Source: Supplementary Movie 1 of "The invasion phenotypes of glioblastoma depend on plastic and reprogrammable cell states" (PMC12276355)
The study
The authors graft patient-derived human glioblastoma cells into mouse brains, study the routes by which they spread through the tissue, and test candidate genes, including ANXA1, by knocking them out.

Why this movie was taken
It compares living tumor cells with and without ANXA1 in brain tissue. GFP-tagged U3013MG cells were grown as tumors in nude mice; 300 µm brain slices were then cut, kept in culture at an air-liquid interface and imaged by time-lapse confocal microscopy. Green: tumor cells (GFP). Red: blood vessels, stained with a fluorescent tomato lectin. Left panel: scramble guide RNA control (labelled ANXA1Scramble; the caption calls it wild type). Right panel: ANXA1 knockout (ANXA1KO). Each panel has its own printed clock, running from 1.5 h to 94.7 h (left) and 94.1 h (right), about 1.5 h per frame over 64 frames. No scale bar is seen in the frames supplied.

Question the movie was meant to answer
Where are the tumor cells relative to blood vessels, how do they move over time, and does this differ between control and ANXA1 knockout?

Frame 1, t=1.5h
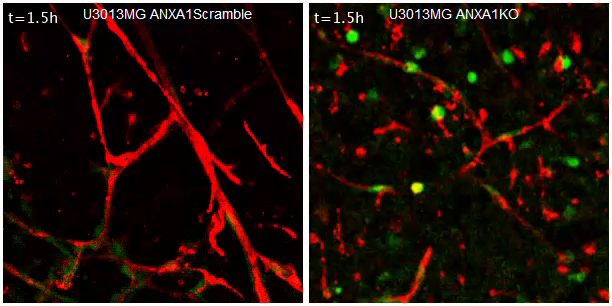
Human glioblastoma cells have been growing in mouse brain, where they can spread either along blood vessels or through the tissue between them. In other glioma work, the outer vessel wall and its basement membrane serve as an adhesive track that cells grip and crawl along. ANXA1, a calcium-dependent membrane-binding protein linked to migration and mesenchymal-like states in other tumors, may support that habit; the knockout tests whether losing it changes where cells sit and how they move. Tomato lectin binds sugars on the endothelium and can also label microglia, while GFP marks the tumor cells.

At the start, the control cells are already vessel-associated: dim, drawn-out GFP signal hugs the vessel walls and gathers around the lower branches, while the tissue enclosed by the vessel loop is almost free of GFP. In the knockout slice, many cells are round and scattered away from any visible vessel, although a few elongated ones still lie along capillaries, so vessel contact is not abolished.

This arrangement was probably set up largely before slicing. Round cells could be non-adherent, dividing or dying, and the knockout field has thinner, more broken lectin-stained profiles, so one frame cannot assign the difference to ANXA1 or reveal motility.

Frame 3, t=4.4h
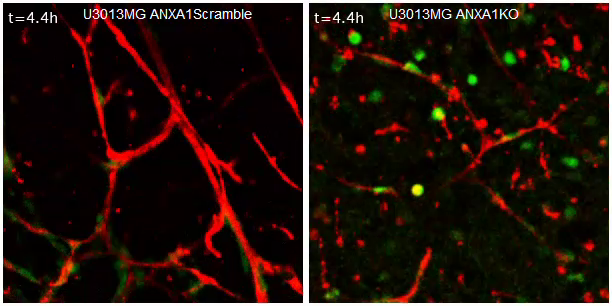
The control cells appear to be using the vessel wall as a track. A small GFP-positive body first sits at the upper fork of the narrow vessel, then lies lower along that same vessel, and by 4.4 h is beside its short side branch. This looks like one cell crawling several body lengths in about 3 h, although frames 1.5 h apart cannot fully prove its identity. On the lower trunk, GFP now forms a longer sleeve against the wall, consistent with cells spreading or advancing there, while the tissue inside the loop stays nearly empty. The vessels themselves shift slightly, so a small focus change may contribute.

In the knockout, most round cells hold their positions and shape. That persistence makes mitotic rounding less likely for most of them, but weak adhesion, poor health and death remain possible. The stationary GFP- and lectin-positive cell may be damaged or engulfed by microglia. Elongated cells still lie on capillaries, and nearby lectin-positive bodies rearrange, probably motile microglia.

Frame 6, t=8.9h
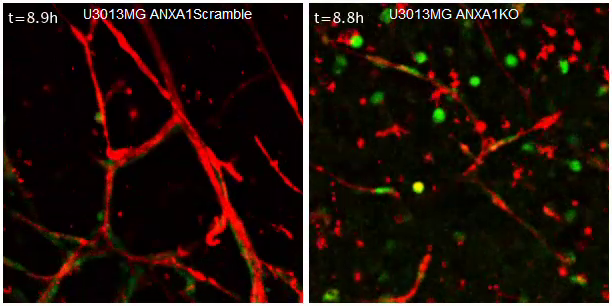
Perivascular crawling in the control looks stop-and-go. The small GFP-positive cell on the narrow vessel stays beside the side branch until about 5.9 h, shifts a short way toward the lower junction by 7.4 h, then holds there as a compact, bulging body while still touching the wall. Adhesion turnover between contraction steps could cause such a pause, and rounding before division would look the same. GFP around the lower branches redistributes along the walls, and the tissue inside the loop remains nearly empty.

In the knockout, most free cells stay round and nearly fixed, but loss of ANXA1 has not abolished vascular attachment: on the upper capillary, GFP becomes more drawn out along the wall, probably a cell stretching or advancing.

A lectin-positive cell, probably microglial, that has overlapped one round tumor cell since the first frame separates from it after 5.9 h and moves toward the capillary, leaving the tumor cell intact. That favors transient contact over engulfment. The nearby vessel tip thickens and loses its fork within hours, more likely from lectin-positive cells settling along it than from vessel growth.

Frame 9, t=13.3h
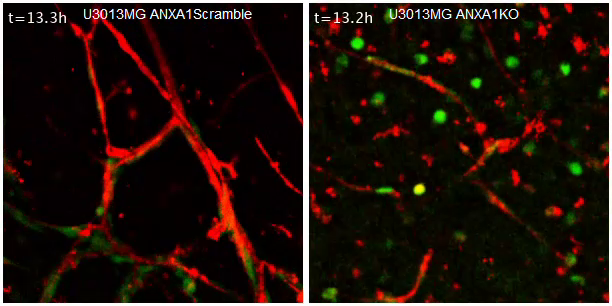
A control cell on the narrow vessel probably divides while attached to the wall. The compact cell flattens along the vessel by 11.8 h, and by 13.3 h two thin bodies lie in its place, one still at the original spot and one nearer the upper fork. They carry nearly equal GFP, and together about as much as the single cell had, which fits one cell shared between two daughters after the earlier rounding. A second cell arriving from the fork is the alternative, since a faint GFP spot shows there at 10.4 h. GFP also broadens around the lower junction and along the main trunk, consistent with cells gathering or spreading there, while the tissue inside the loop remains nearly empty. A curled lectin-positive branch beside the trunk contracts into a clump, probably a cut capillary end pulling back.

In the knockout, the spindle-shaped cell on the short central branch stays long until 10.3 h, then shortens to about half by 11.8 h as a bulky lectin-positive body appears against it. The branch's outer arm breaks into clustered lectin-positive bodies. This supports mobile microglia-like cells having covered that arm, although capillary collapse or a focus change is possible; they may have displaced the tumor cell or triggered its retraction. GFP still lines the upper capillary, so attachment persists without ANXA1, while most round cells remain nearly fixed.

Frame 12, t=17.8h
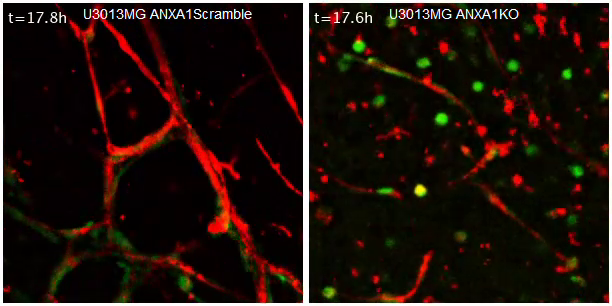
Control cells use vessel junctions as turning points. On the cross-branch, GFP gathers along the loop-facing wall by 14.8 h, reaches the corner by 16.3 h, and by 17.8 h forms a thin strand curving from the cross-branch onto the descending vessel. This fits one cell stretching around the bend, probably keeping adhesions on both arms, though two overlapping cells could look the same. On the narrow vessel, the upper of the two small bodies moves to the fork by 14.8 h while the lower stays put, as expected if daughters of a division part along the wall. The compact cell beside the lower descending vessel holds still until 16.3 h, then is gone from that spot as GFP appears on the branch just below, probably because it stepped across. The broad GFP patch there shifts to the junction's loop-facing side. Cells therefore change vessels while the open tissue stays nearly empty.

In the knockout, the short spindle on the left capillary keeps its place and shape, showing attachment without visible travel, and the round cells barely move. Lectin-positive bodies keep regrouping nearby, so motility persists in other cells of this slice, though that does not prove the tumor cells are healthy.

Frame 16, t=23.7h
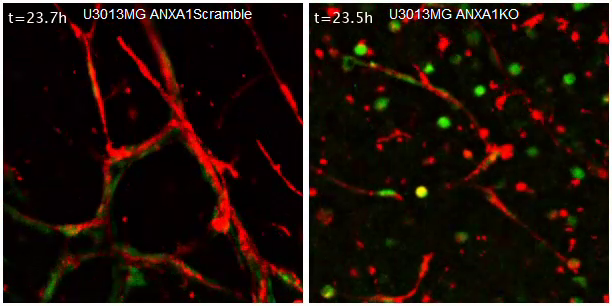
Control cells can span a vessel bend instead of following every contour. The strand at the loop's upper corner lengthens until, by 20.7 h, it runs in a smooth arc from the cross-branch to near the lower junction, with a narrow gap between it and the lectin-stained wall at the bend. That taut shape suggests a body or process held at both ends under contractile tension, though several cells end to end would look alike. By 23.7 h its lower part has faded, and GFP remains mainly along the upper descending vessel, consistent with rear release or retraction. At the upper trunk junction, GFP lengthens up the trunk from 19.2 h, probably a cell climbing away from the corner. On the narrow vessel, the body at the fork returns and abuts its lower partner by 23.7 h, so movement along the wall is reversible.

The long lectin-positive strand joining the trunk has lost its far end by 23.7 h and is withdrawing toward the trunk, as a severed capillary might.

In the knockout, the GFP streak on the upper capillary shifts away from that vessel's upper end, a little beyond the drift shared by the round cells. This probably shows slow vessel-guided crawling without ANXA1. The left spindle and most round cells stay put.

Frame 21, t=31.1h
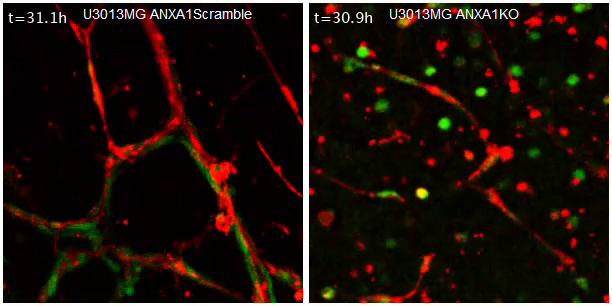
Control cells pass through vessel junctions in a sequence. GFP on the cross-branch gathers toward its main-trunk end by 26.6 h, swells across the corner at 28.1 h, then thins there as it lengthens down the loop-facing trunk wall by 31.1 h. This fits one cell leading onto the new vessel and pulling its body around the bend, probably by forward adhesion and rear contraction, though a relay of cells could look alike. Below the loop, GFP broadens between two neighbouring branches, so cells can apparently bridge short gaps.

The thin lectin-positive strand joining the trunk finishes withdrawing by 25.2 h as bright lectin material thickens the trunk, then compacts at its side branch. Recoil of a severed capillary fits this best, although a retracting lectin-positive cell is possible.

In the knockout, the GFP-positive cell on the short central branch has stayed there beside the lectin-positive bodies and remains elongated, so they did not clear it. The left spindle and round cells stay nearly fixed.

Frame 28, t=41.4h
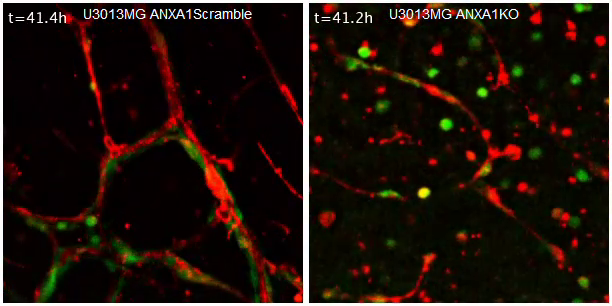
Control cells keep crossing vessel corners, and some now round up at the lower junction. On the main trunk, the elongated GFP-positive cell gathers into a plump body below the upper corner by 37.0 h, with a thin tail still curving back toward the cross-branch. This supports a cell leading onto the trunk while its rear stays anchored, though it then advances little. On the descending vessel, GFP extends down the wall, spreads across the gap at 38.5 h and brightens on the lower branch by 41.4 h, probably a cell stepping between vessels.

At the lower junction, the broad GFP bridge gives way to compact bodies. One on the vessel leading away is round at 37.0 h and drawn out again by 38.5 h, so rounding can be brief; another, drawn-out at 40.0 h, appears round at 41.4 h. Mitotic rounding, a migratory pause or early death could explain this, and none of these bodies has clearly divided.

In the knockout, the left spindle and most round cells stay put, while GFP on the short central branch shortens but remains attached, showing contact with little net travel.

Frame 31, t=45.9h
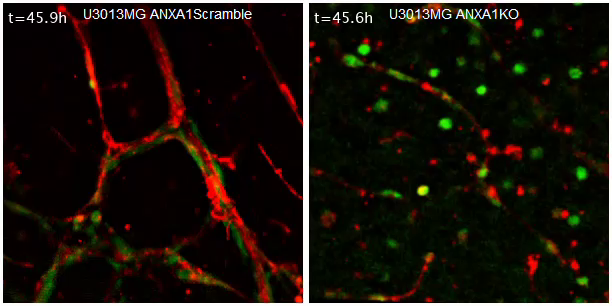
The control cells stay in their perivascular niche, and those at the lower junction remain compact. A round body there persists from 41.4 to 45.9 h without a visible division, longer than mitotic rounding usually lasts, so a pause, an arrest or early death now fits better. On the main trunk, the plump body thins and GFP lines both sides of the wall by 45.9 h, probably from cells spreading around the vessel. The small cell on the narrow vessel stays put, and the loop's interior remains nearly empty.

In the knockout, the central-branch cell shortens further into a rounded body still touching lectin-positive material, suggesting it loses spread adhesion without leaving. The left spindle and free round cells hardly move.

Many lectin-positive bodies in the knockout slice, including the large branched one at the upper capillary's end, vanish together between 42.6 and 44.1 h while others appear; a focal shift explains this better than mass microglial migration or death, and it weakens readings of GFP gain or loss there. The control slice shows no such break, so its changes are not affected.

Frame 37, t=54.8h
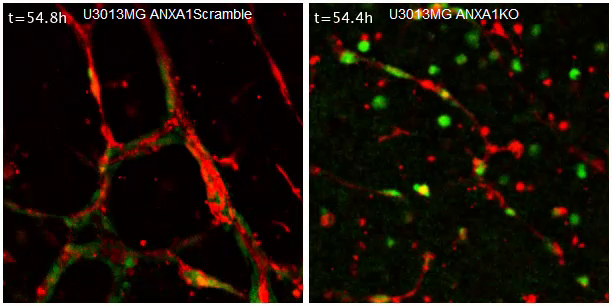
Control cells spread both ways from the upper trunk junction. From 50.3 h, GFP emerges just above the corner, then lengthens up the trunk wall by 53.3–54.8 h, while GFP on the outer wall thins beside the lectin-rich mass and builds farther down the trunk. This fits separate cells crawling in opposite directions, suggesting that local adhesion and polarity, rather than one tissue-wide cue, set direction, although a focal shift may contribute. At the lower junction, the round body lasts until 48.8 h, then drawn-out GFP spans the gap to the descending vessel. Respreading after a pause is now plausible, making death less certain, but no division is seen.

In the knockout, GFP near the central branch advances a short step along the capillary by 47.0 h, then holds, probably limited vessel-guided movement. One bright round cell disappears between 52.9 and 54.4 h while its neighbours remain, so it may have died, been cleared or left the focal plane. Most others stay nearly fixed.

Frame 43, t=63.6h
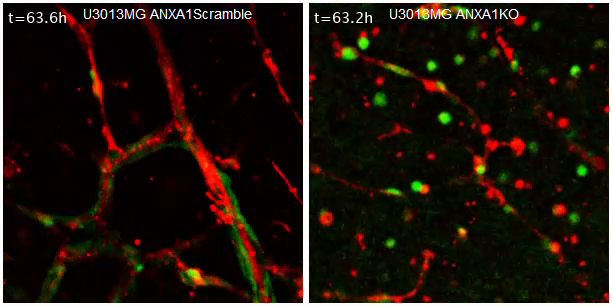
Control cells stream along the main trunk and pack both of its sides below the loop. A compact GFP-positive body bulges from the outer wall at 57.7 h, and by 59.2–60.7 h GFP lies there as a long strand, probably a cell respreading on the wall. By 63.6 h another swelling follows beside the lectin-rich mass. GFP above the upper junction fades after 56.2 h, so that cell may have crawled onward or left focus. The cross-branch cell again thins into an arc across the corner. The spindle on the lower branch gathers into a bright, compact body by 63.6 h; rear retraction could do this, but much of the body is also lectin-positive, so a lectin-positive cell pressed against it, or lectin entering a failing cell, is possible.

In the knockout, the double-positive body near the left spindle separates: from 55.9 to 60.3 h the round tumor cell slips about half a cell width away from a lectin-positive cell that hardly moves. Contact therefore fits better than engulfment. A peripheral round cell fades from view, by death, clearance or focus loss. The left spindle and most free cells stay fixed, so attachment without ANXA1 still brings little travel.

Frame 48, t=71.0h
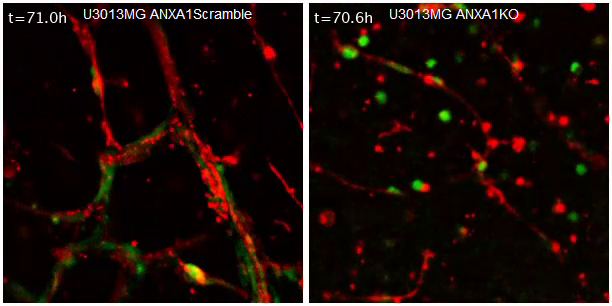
Control cells keep exchanging places around the upper trunk corner. The arc bridging the cross-branch and trunk thins by 66.6 h and is then lost, while GFP strengthens on the descending vessel and later along the opposite wall of the cross-branch. Probably one cell released its trunk-side anchor and shortened as others spread around the wall. The swelling beside the lectin-rich mass stretches into a long strand by 68.1 h, then thins as GFP reaches farther down the trunk, supporting the respreading cycle seen earlier. The compact cell on the lower branch holds its place with a tail along the vessel and does not divide. Lectin at the upper junction breaks into puncta by 69.6 h, perhaps through endothelial damage or lectin uptake, yet tumor cells remain attached.

In the knockout, the left spindle shortens in place by 69.1–70.6 h, so attachment persists while spreading declines. Several faint cells dim as the whole background darkens at 66.2 h, so their loss cannot be read as death. Brighter round cells stay put.

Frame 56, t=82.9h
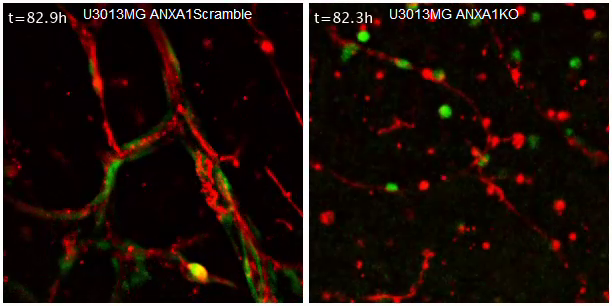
Control cells keep moving along the main trunk, now threading around and through the lectin-rich mass. The mass opens into a looped outline with GFP between its strands, and GFP on the outer wall gathers into a plump body by 81.4 h. Another compact body appears at the mass's lower tip, and by 82.9 h thin strands lead from it down the trunk, probably processes gripping ahead of cell bodies. GFP returns above the upper junction from 78.4 h, while a cell stretches around the descending vessel's corner. A straight lectin-positive line forms along the trunk's outer wall, from the side branch to the upper junction, by 78.4 h, but lectin on the cross-branch stays beaded, so endothelial damage remains possible. The compact lower-branch cell stays undivided and double-positive.

In the knockout, the round cell beside the left spindle vanishes by 72.0 h while its lectin-positive neighbour remains, making clearance possible again, though unproven. Two more round cells are lost by 80.8 h, and another near the upper capillary turns ragged and dim, consistent with death, though focus may contribute. The left spindle and the upper-capillary streak compact in place: cells stay attached but spread less.

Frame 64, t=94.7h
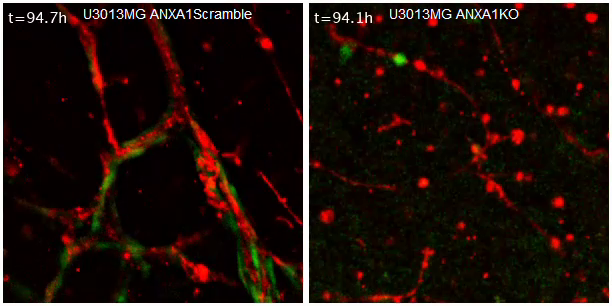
Tumor cells are now being lost in both slices, but only the control keeps a moving perivascular population. In the knockout, the free round cell below the upper capillary goes by 83.8 h, the bright one above it by 86.7 h, and the left spindle between 89.7 and 91.1 h. Each loss takes no more than one frame, while nearby lectin-positive bodies hold position. Death or clearance therefore fits better than focus loss; background noise also rises in the GFP channel, but it is grainy and field-wide, so it does not show GFP leaking from dying cells. One ragged cell and one compact cell remain on the upper capillary.

The control's compact lower-branch cell also dies, probably: its double-positive body turns ragged at 85.8 h, dims at 87.3 h, and its GFP is gone by 88.8 h, while the lectin-positive part stays as a remnant, neighbour or phagocyte. Its long rounding now looks more like decline than a pause. Elsewhere, GFP strands lengthen down the trunk and a continuous arch forms across the lower junction, while the loop's interior stays nearly empty.

The knockout's immobility may thus partly reflect poor survival; one slice per genotype cannot separate that from defective vessel-guided migration.

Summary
Control glioblastoma cells use the outer vessel wall as a track. Faint, drawn-out GFP already hugs the vessels at 1.5 h. Over four days cells appear to crawl in a stop-and-go way, turn at junctions (16–31 h), shorten and respread (37–68 h), and move both ways from one corner (50–55 h). One cell on the narrow vessel probably divides: it rounds at 7.4–8.9 h, and by 13.3 h two bodies of nearly equal GFP replace it and part along the wall. At 94.7 h GFP strands still line the trunk and lower junction, while the tissue between vessels stays nearly empty. Grip at the front and contraction behind probably drive this, though neither was measured.

In the knockout slice, many cells are round and lie between vessels from the start, and for days they move only with the slice's shared drift. A few stay attached to capillaries, and one streak probably crawls slowly (18–24 h), so vessel contact is not abolished. Attached cells later shorten, and from about 70 h GFP-positive cells are lost, mostly abruptly. Two clear ones remain at 94.1 h, both at the upper capillary. Loss fits death or clearance better than defocus late on, but neither is proven. No completed division was identified in the knockout.

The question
Partly answered. Position differs clearly: control cells sit along vessels throughout (1.5, 41.4, 63.6, 94.7 h), whereas most knockout cells are round and off visible vessels (1.5–63.2 h). Movement also differs: control GFP is repeatedly redistributed along walls and around corners (14.8–31.1, 50.3–54.8 h), while most knockout cells stay put. The movie therefore fits a role for ANXA1 in perivascular migration. It does not establish cause, because it shows one field per genotype, the vessels differ, positions were largely set before imaging, the knockout's focus shifts at 44.1 h and its display darkens at 66.2 h, and most visible knockout cells are lost by 94.1 h. Poor survival could cause immobility or result from lost vessel contact; in other glioma lines, ANXA1 knockdown reduced both proliferation and migration [PMC9344830]. Roundness alone is not diagnostic, since cells of this line without the knockout are also mostly round in the study's zebrafish movie.

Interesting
Control cells cut corners: smooth GFP arcs stand off the wall at bends (20.7, 41.4, 63.6 h). This could mean contractile cells or cell chains held at both ends. Fairly confident of the arcs, unsure of the mechanism. Test with sparse two-colour labelling, laser cutting and myosin inhibition.

Knockout cells stay round for days before vanishing. This may be slow detachment-induced death, or sickness from the outset. Low confidence. Test with caspase and membrane-integrity reporters, ANXA1 re-expression and caspase inhibition, scoring motility only in live cells.

Lectin-positive structures change too. In the control, a curled branch clumps by 13 h and a long strand withdraws onto the trunk between 22 and 28 h, building the lectin-rich mass that later opens into loops with tumor cells around it. Cut capillaries recoiling without blood flow would explain this. In the knockout slice, irregular or branched bodies become mostly round by 41–63 h, perhaps microglia activating or dying. Moderately confident of the changes, not of cell identity. Test with microglial and endothelial reporters, tumor-free slices and microglial depletion.

